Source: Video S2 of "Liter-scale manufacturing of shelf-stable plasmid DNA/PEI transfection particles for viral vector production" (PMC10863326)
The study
The authors scale up the manufacture of plasmid DNA/PEIpro nanoparticles of controlled size and test them physically and in cells. Part of the work compares how particles of 50 nm and 400 nm are handled by cells.

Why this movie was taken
Live confocal imaging of B16F10 mouse melanoma cells expressing galectin-8-mRuby3 (red), given 50-nm particles at 1 µg DNA/mL with 10% of the DNA labelled with Cy5 (shown cyan/blue). Galectin-8 is spread through the cytosol and gathers at ruptured endosomes, where it forms bright red puncta. Single panel, one focal plane (Z = 10), 63x lens, field about 101 µm wide, scale bar 10 µm. Imaging began about 30 min after mounting and ran for a total of 4 h; 58 frames, interval not stated.

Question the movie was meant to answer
Do the particles enter the cells and rupture endosomes, and if so when, where and how often?

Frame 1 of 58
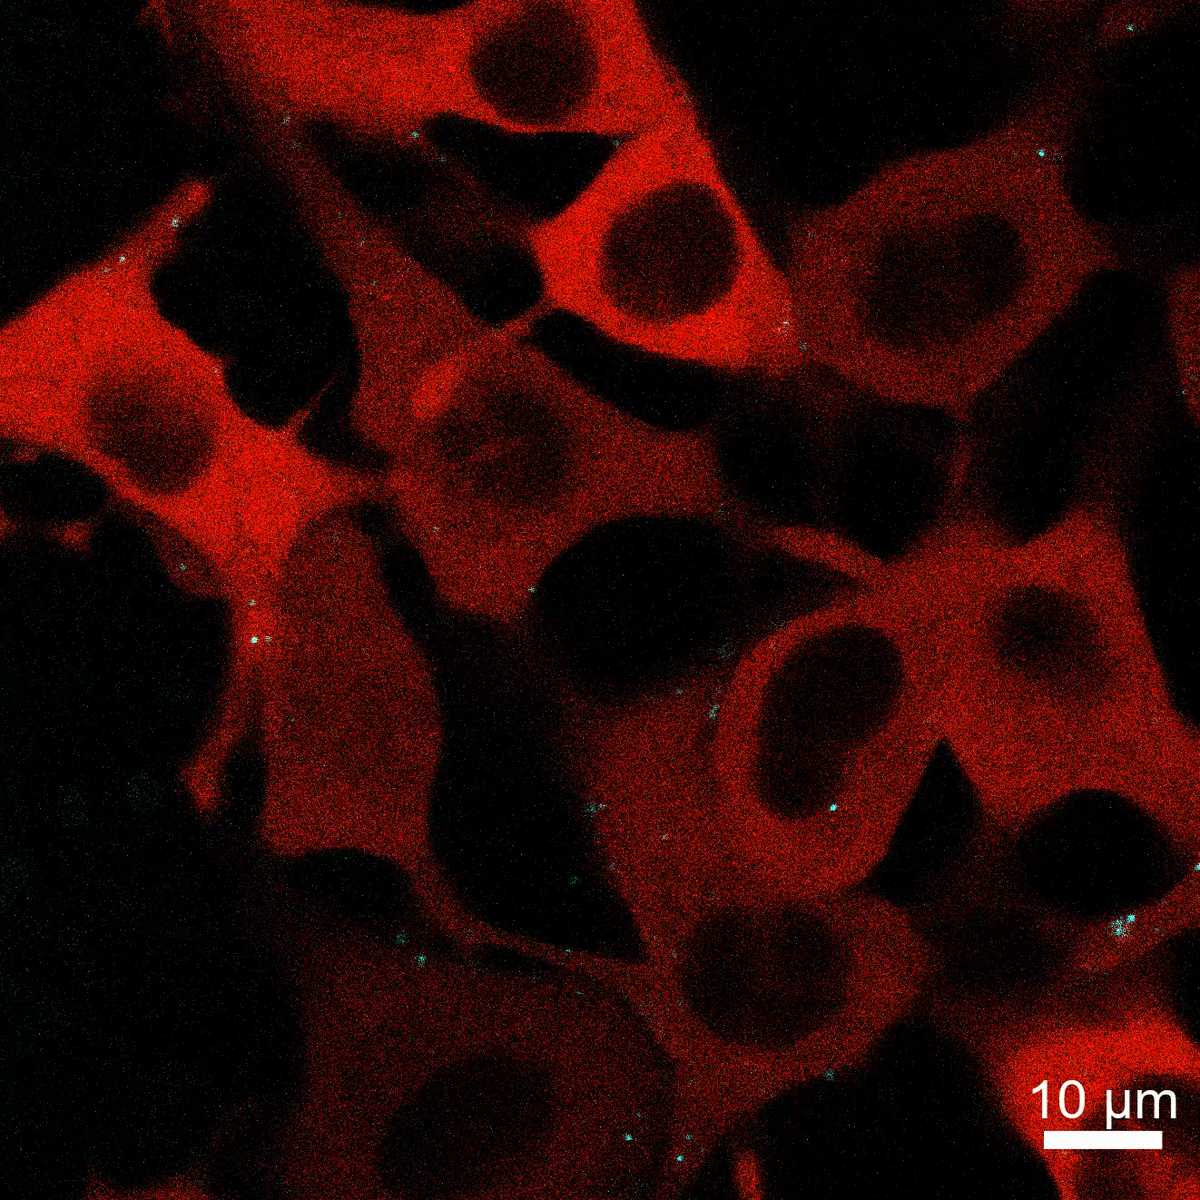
These B16F10 melanoma cells have met the DNA/PEI particles, but their endosomes show no sign of rupture yet. Galectin-8-mRuby3 is spread smoothly through the cytosol and is weaker in the nuclei; cells differ in brightness, probably because they express different amounts. Galectin-8 is a cytosolic lectin whose sugar ligands normally face the endosome lumen, out of its reach. If a membrane breaks, those glycans are exposed and galectin-8 gathers on them as a punctum. No such punctum is evident here; the elongated brighter patch in one cell is several micrometres long and is more likely an overlapping process from a neighbour.

From other work, cationic PEI particles bind anionic proteoglycans on the cell surface, are endocytosed, and may rupture the acidifying compartment, possibly by PEI buffering and osmotic swelling or by direct membrane damage. The experiment asks when, where and how often this happens.

Cy5-DNA appears as sparse spots, many along cell margins and thin processes, as expected for surface binding or early uptake. A few lie over cell bodies, one beside a nucleus, and may already be internalised, though one optical plane cannot prove it. Particles this small (presumably the 50-nm sample) are below optical resolution, so the brightest spots may be clusters.

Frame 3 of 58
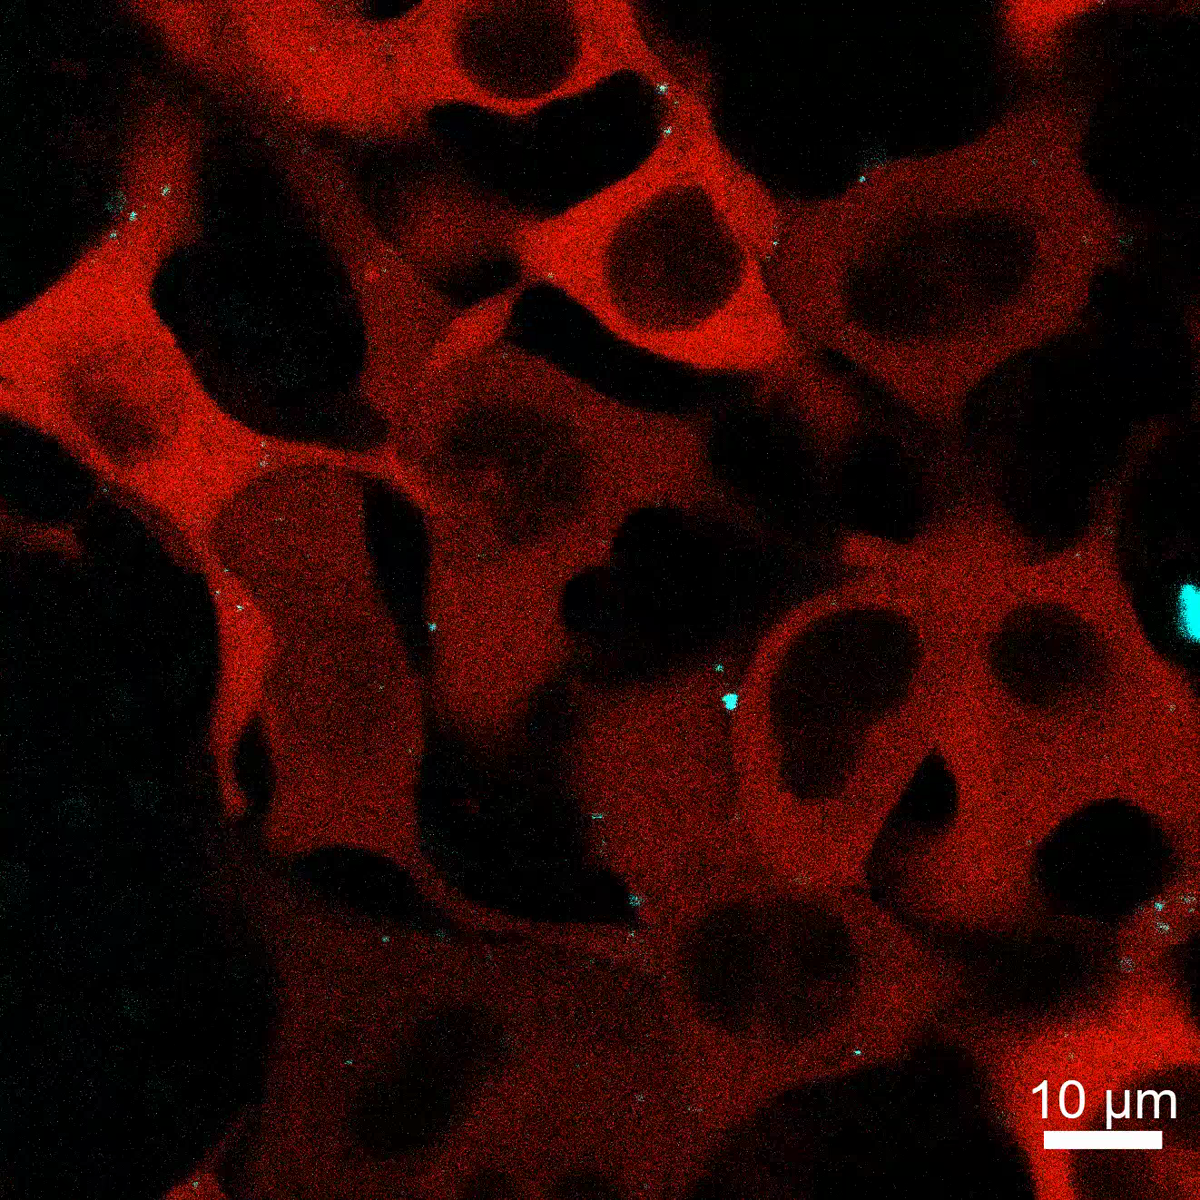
Galectin-8 remains almost entirely free in the cytosol, so widespread endosome rupture has not begun. One candidate deserves following: in a dim, elongated cell in the upper part of the field, a faint galectin-8 spot less than about 1 µm across lies beside a weak Cy5 spot. It could mark a first damaged endosome, but it appears only in the current frame and may be a small overlap of cytoplasm.

Cy5-DNA still lies mainly along cell margins. The spot beside a nucleus is gone, having probably left the focal plane. A clump about 1 µm wide now sits at a border between two cells, and a larger one lies against a cell at the field edge; these are probably aggregates that settled or drifted in, with no galectin-8 around them.

The cells stay motile: one pushes a broad lobe into a neighbouring gap. The elongated patch noted earlier now tapers from a bright neighbour, supporting its reading as a cell process.

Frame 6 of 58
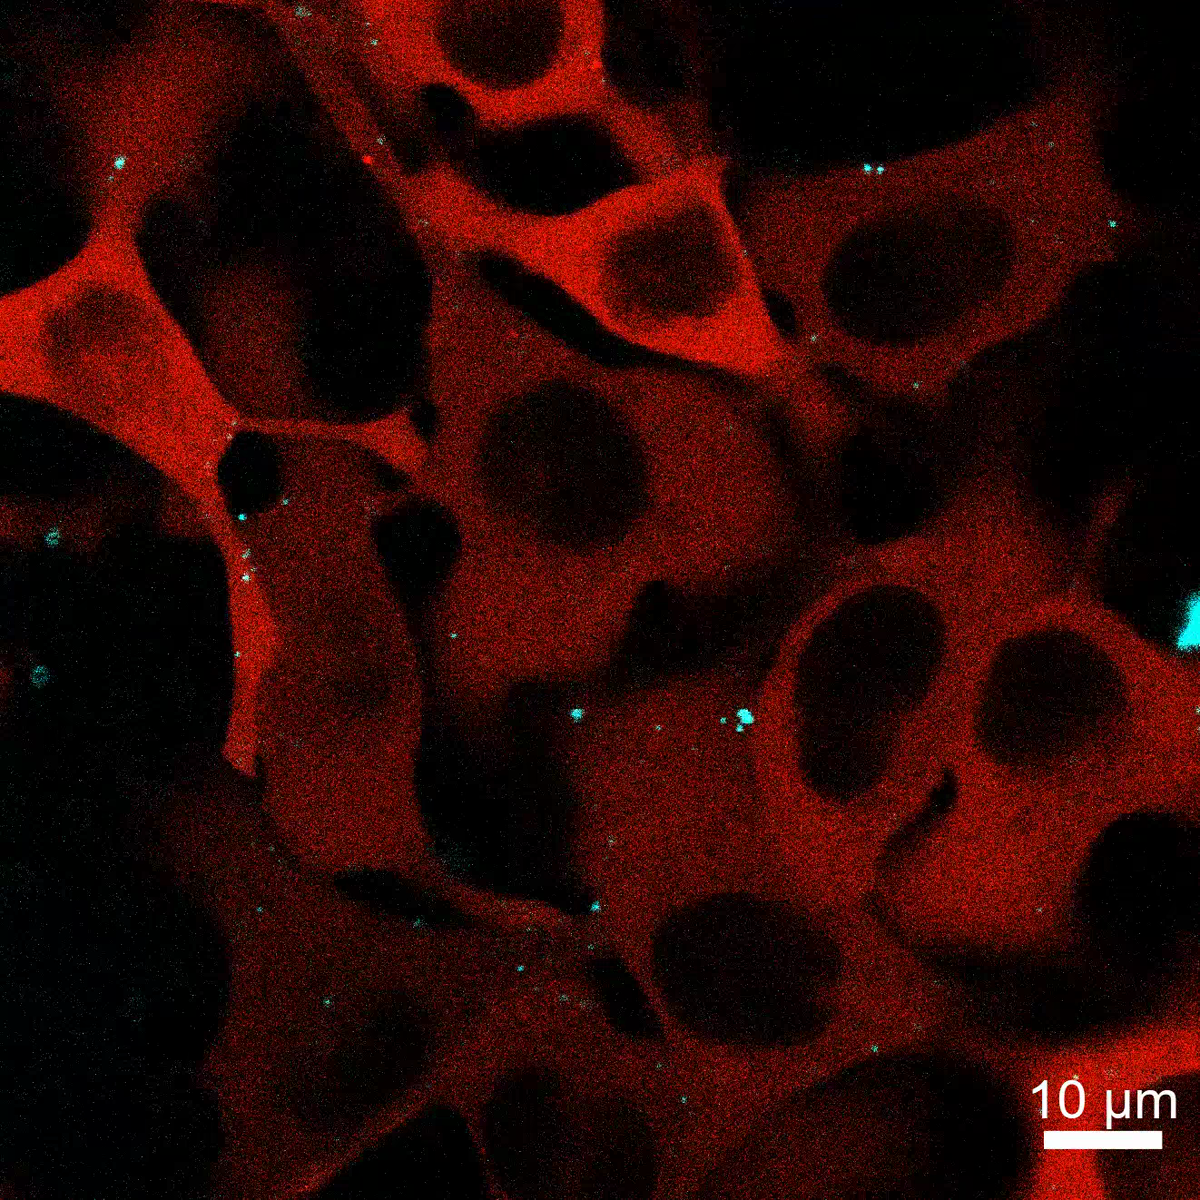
The first convincing galectin-8 punctum has formed: a compact, bright spot under 1 µm across in a thin cell process in the upper part of the field, standing out from cytosol that is otherwise smooth. Cytosolic galectin-8 has probably bound luminal glycans exposed by a ruptured endosome. A weaker spot lies in the same process one frame earlier, about 3 µm away, so one endosome may have gathered galectin-8 over at least one frame interval, roughly 4 min if frames are evenly spaced. The nearest clear Cy5 spot lies about 2 µm away. The responsible particle may carry little label or sit out of plane, and damage unrelated to particles remains possible. The faint candidate noted earlier cannot be followed through to this punctum, and another faint spot in the central dim cell is seen only in the current frame.

Cy5-DNA spots now lie over several cell bodies as well as along margins, consistent with continuing binding and uptake, mostly without galectin-8. The clump at the cell border has gained small neighbouring spots, probably by particles gathering there. Meanwhile the cells keep remodelling their contacts: a gap opens between two neighbours, and the tapered process leaves the plane or retracts.

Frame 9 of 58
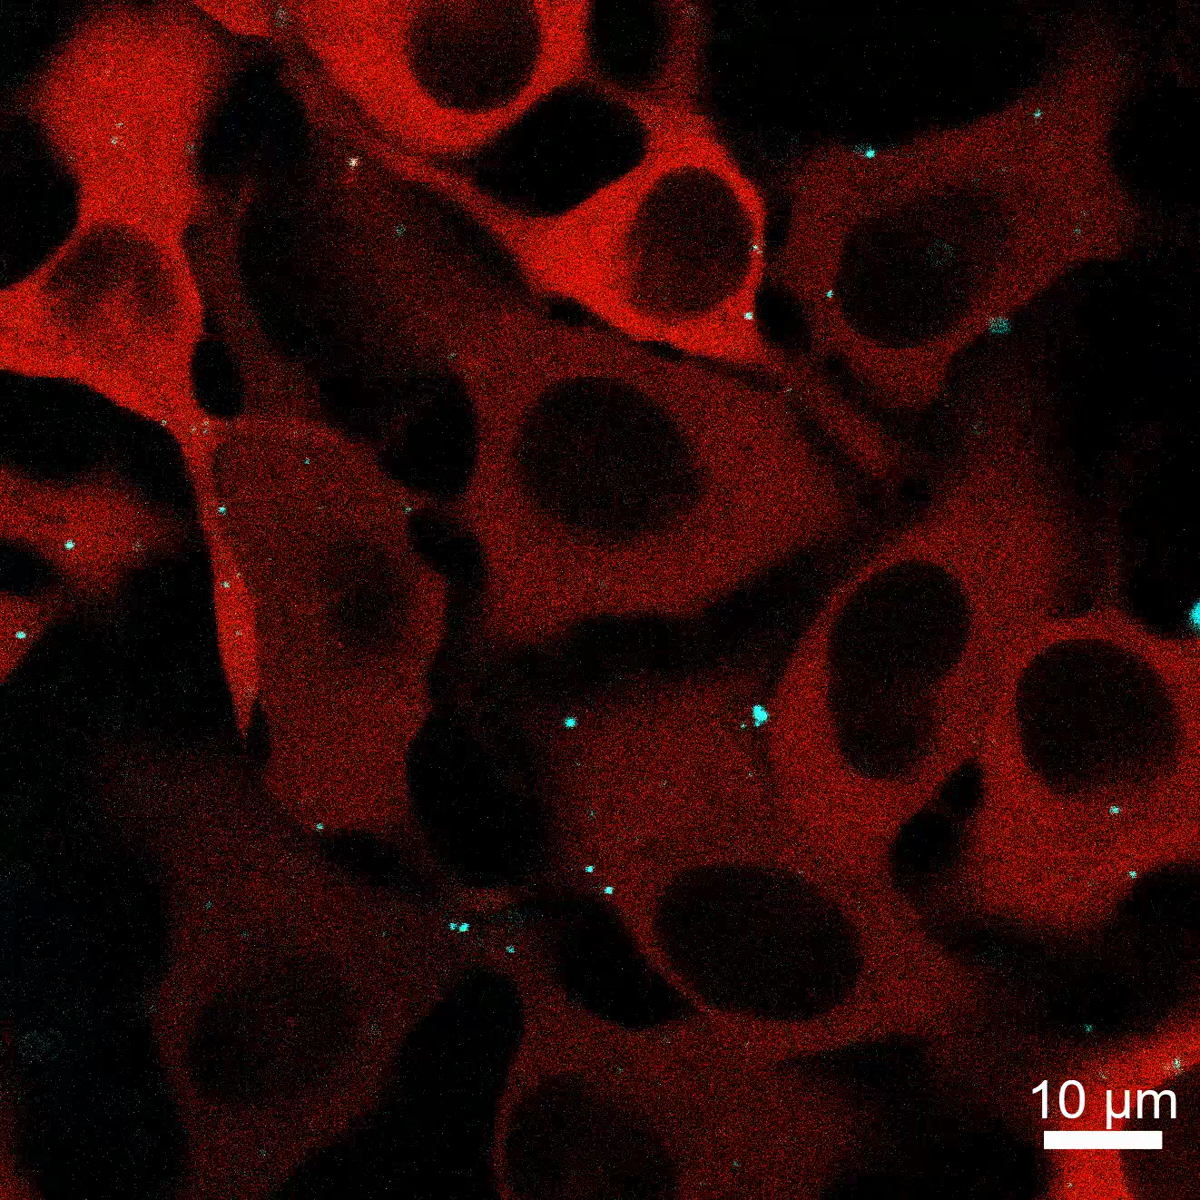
The first galectin-8 punctum now shares its position with Cy5-DNA, which strengthens the case that a particle-bearing endosome ruptured. Galectin-8 stays concentrated through these frames while the Cy5 spot goes from about 2 µm away to nearly touching, then to overlapping within optical resolution, over roughly 12 min if frames are evenly spaced. Because galectin-8 gathered before the overlap, a damaged endosome may have met or fused with a DNA-carrying one. Alternatively, the cargo was in the same compartment but out of plane, or vesicle movement between channel exposures separated the signals. One plane cannot decide between these, or show whether DNA reached the cytosol.

Rupture remains rare: other Cy5 spots, including the border clump and those along the bright cells, show no clear galectin-8 gathering.

Meanwhile a bright cell withdraws a slender, swollen-tipped process about 16 µm long, shortening it to a stub and then losing it, probably by contractile retraction after its tip detached; neighbours reshape around it.

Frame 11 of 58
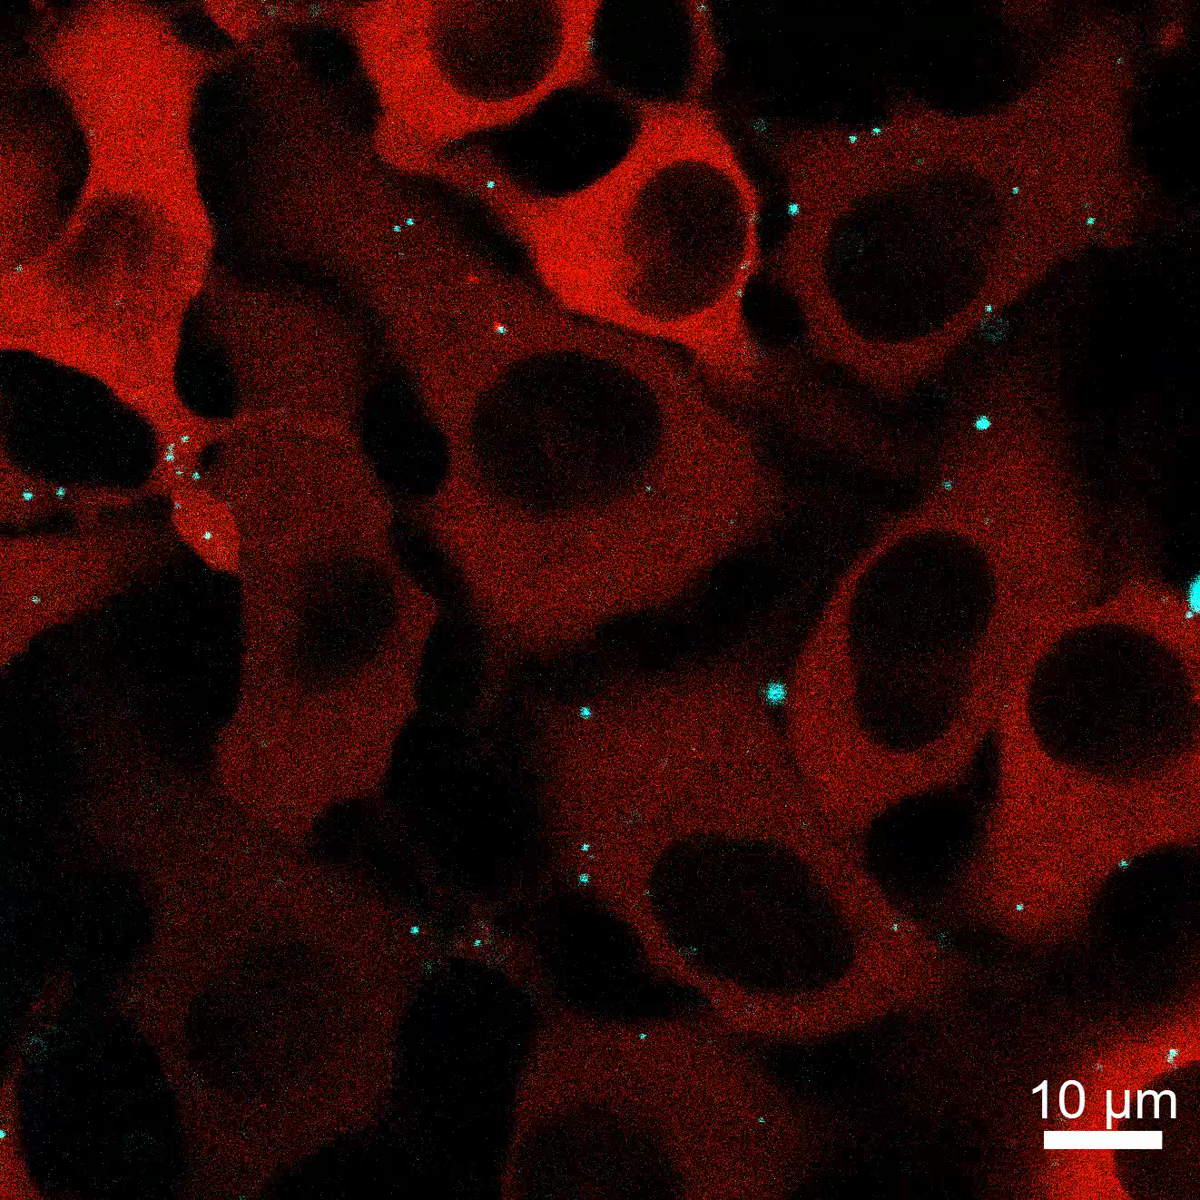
A second galectin-8 signal with Cy5-DNA has appeared, so a particle-bearing endosome is probably damaged close to a nucleus. In the central dim cell, a compact galectin-8 punctum lies about 3 µm from the nuclear edge, with Cy5 directly against it. A fainter galectin-8 spot about 5 µm away has no clear Cy5 and remains only a candidate. The earlier punctum left the plane one frame ago. The new one could be a fresh rupture, or the same endosome carried nearly 19 µm inward, which microtubule motors could manage in about 8 min if frames are evenly spaced; the gap prevents linking them.

A bright cell at the left shortens its tapering tail by roughly 6–7 µm per frame into a compact bulb, probably by actomyosin contraction. Cy5 spots now crowd its neck and one lies over the bulb, probably swept together with the shrinking membrane, though new binding may contribute. Galectin-8 shows no clear gathering there, so particle accumulation alone does not mean rupture.

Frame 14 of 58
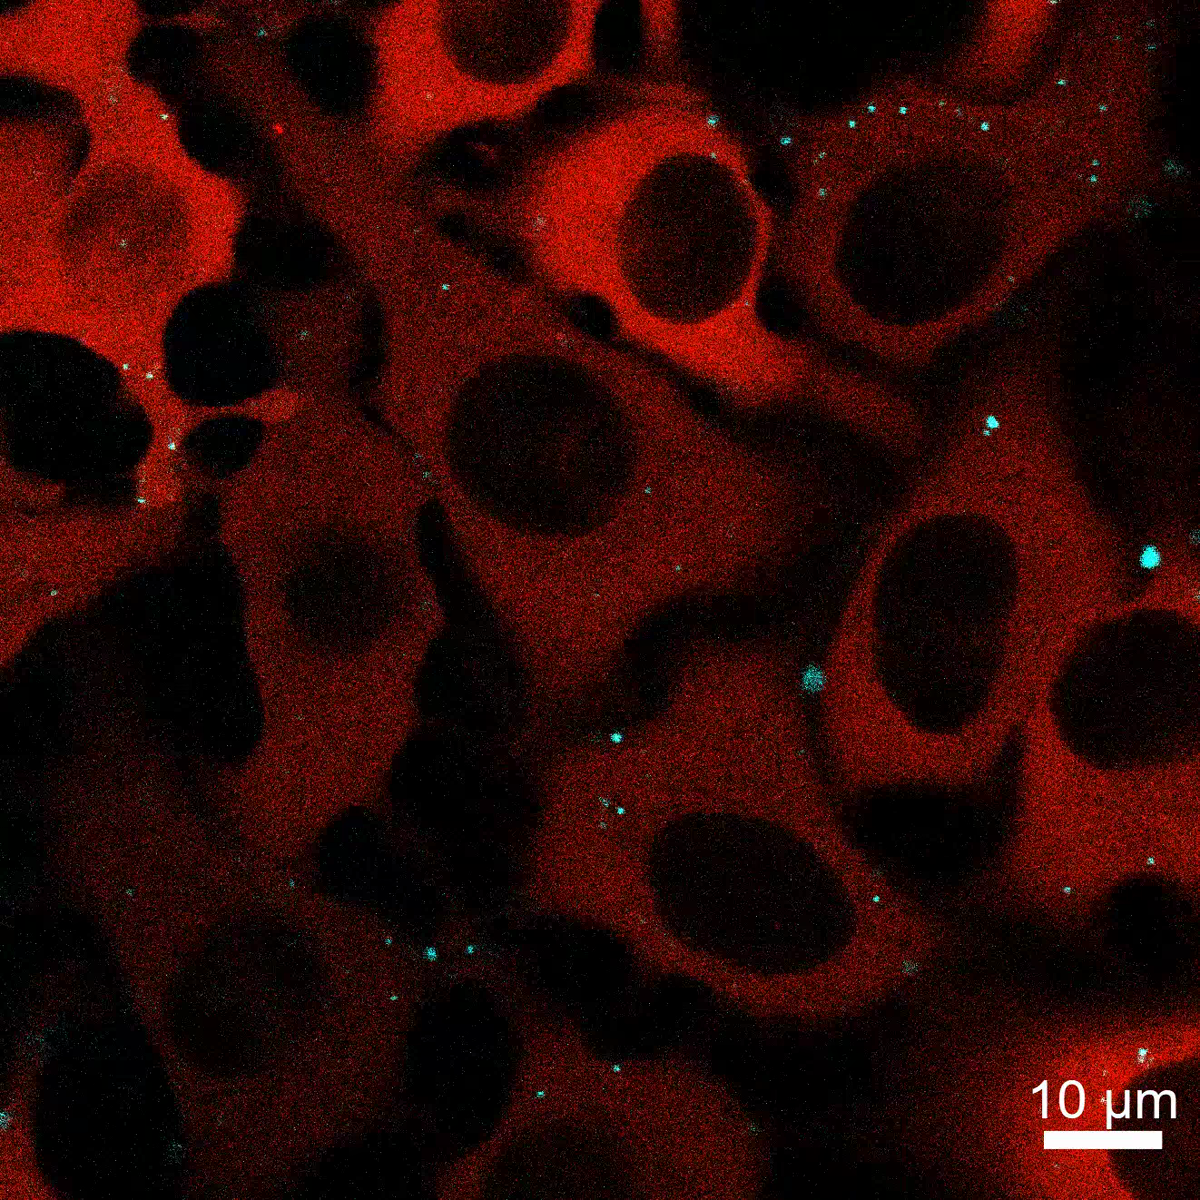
The dim central cell now has two galectin-8 puncta in one frame, so it probably holds at least two damaged endosomes. The faint candidate beside the nucleus becomes a compact, bright punctum with no clear Cy5, while the Cy5-associated one persists against the nuclear edge. A frame later that site shows mainly Cy5, so the galectin-8 has left the plane, dispersed or separated from it.

A galectin-8 punctum then lies about 9 µm outward, with Cy5 about 1 µm away, and a frame later about 10 µm farther along the cell's thin extension, without Cy5. If this is the candidate endosome, it is probably moving on microtubules, making the earlier 19 µm link plausible but still unproven. DNA escape remains unproven too, since Cy5 could be out of plane.

Rupture stays rare even as more Cy5 spots line the upper-right cell's margin, consistent with continued binding. Nearby, the left cell withdraws its bulb further and the upper bright cell loses its tapering process.

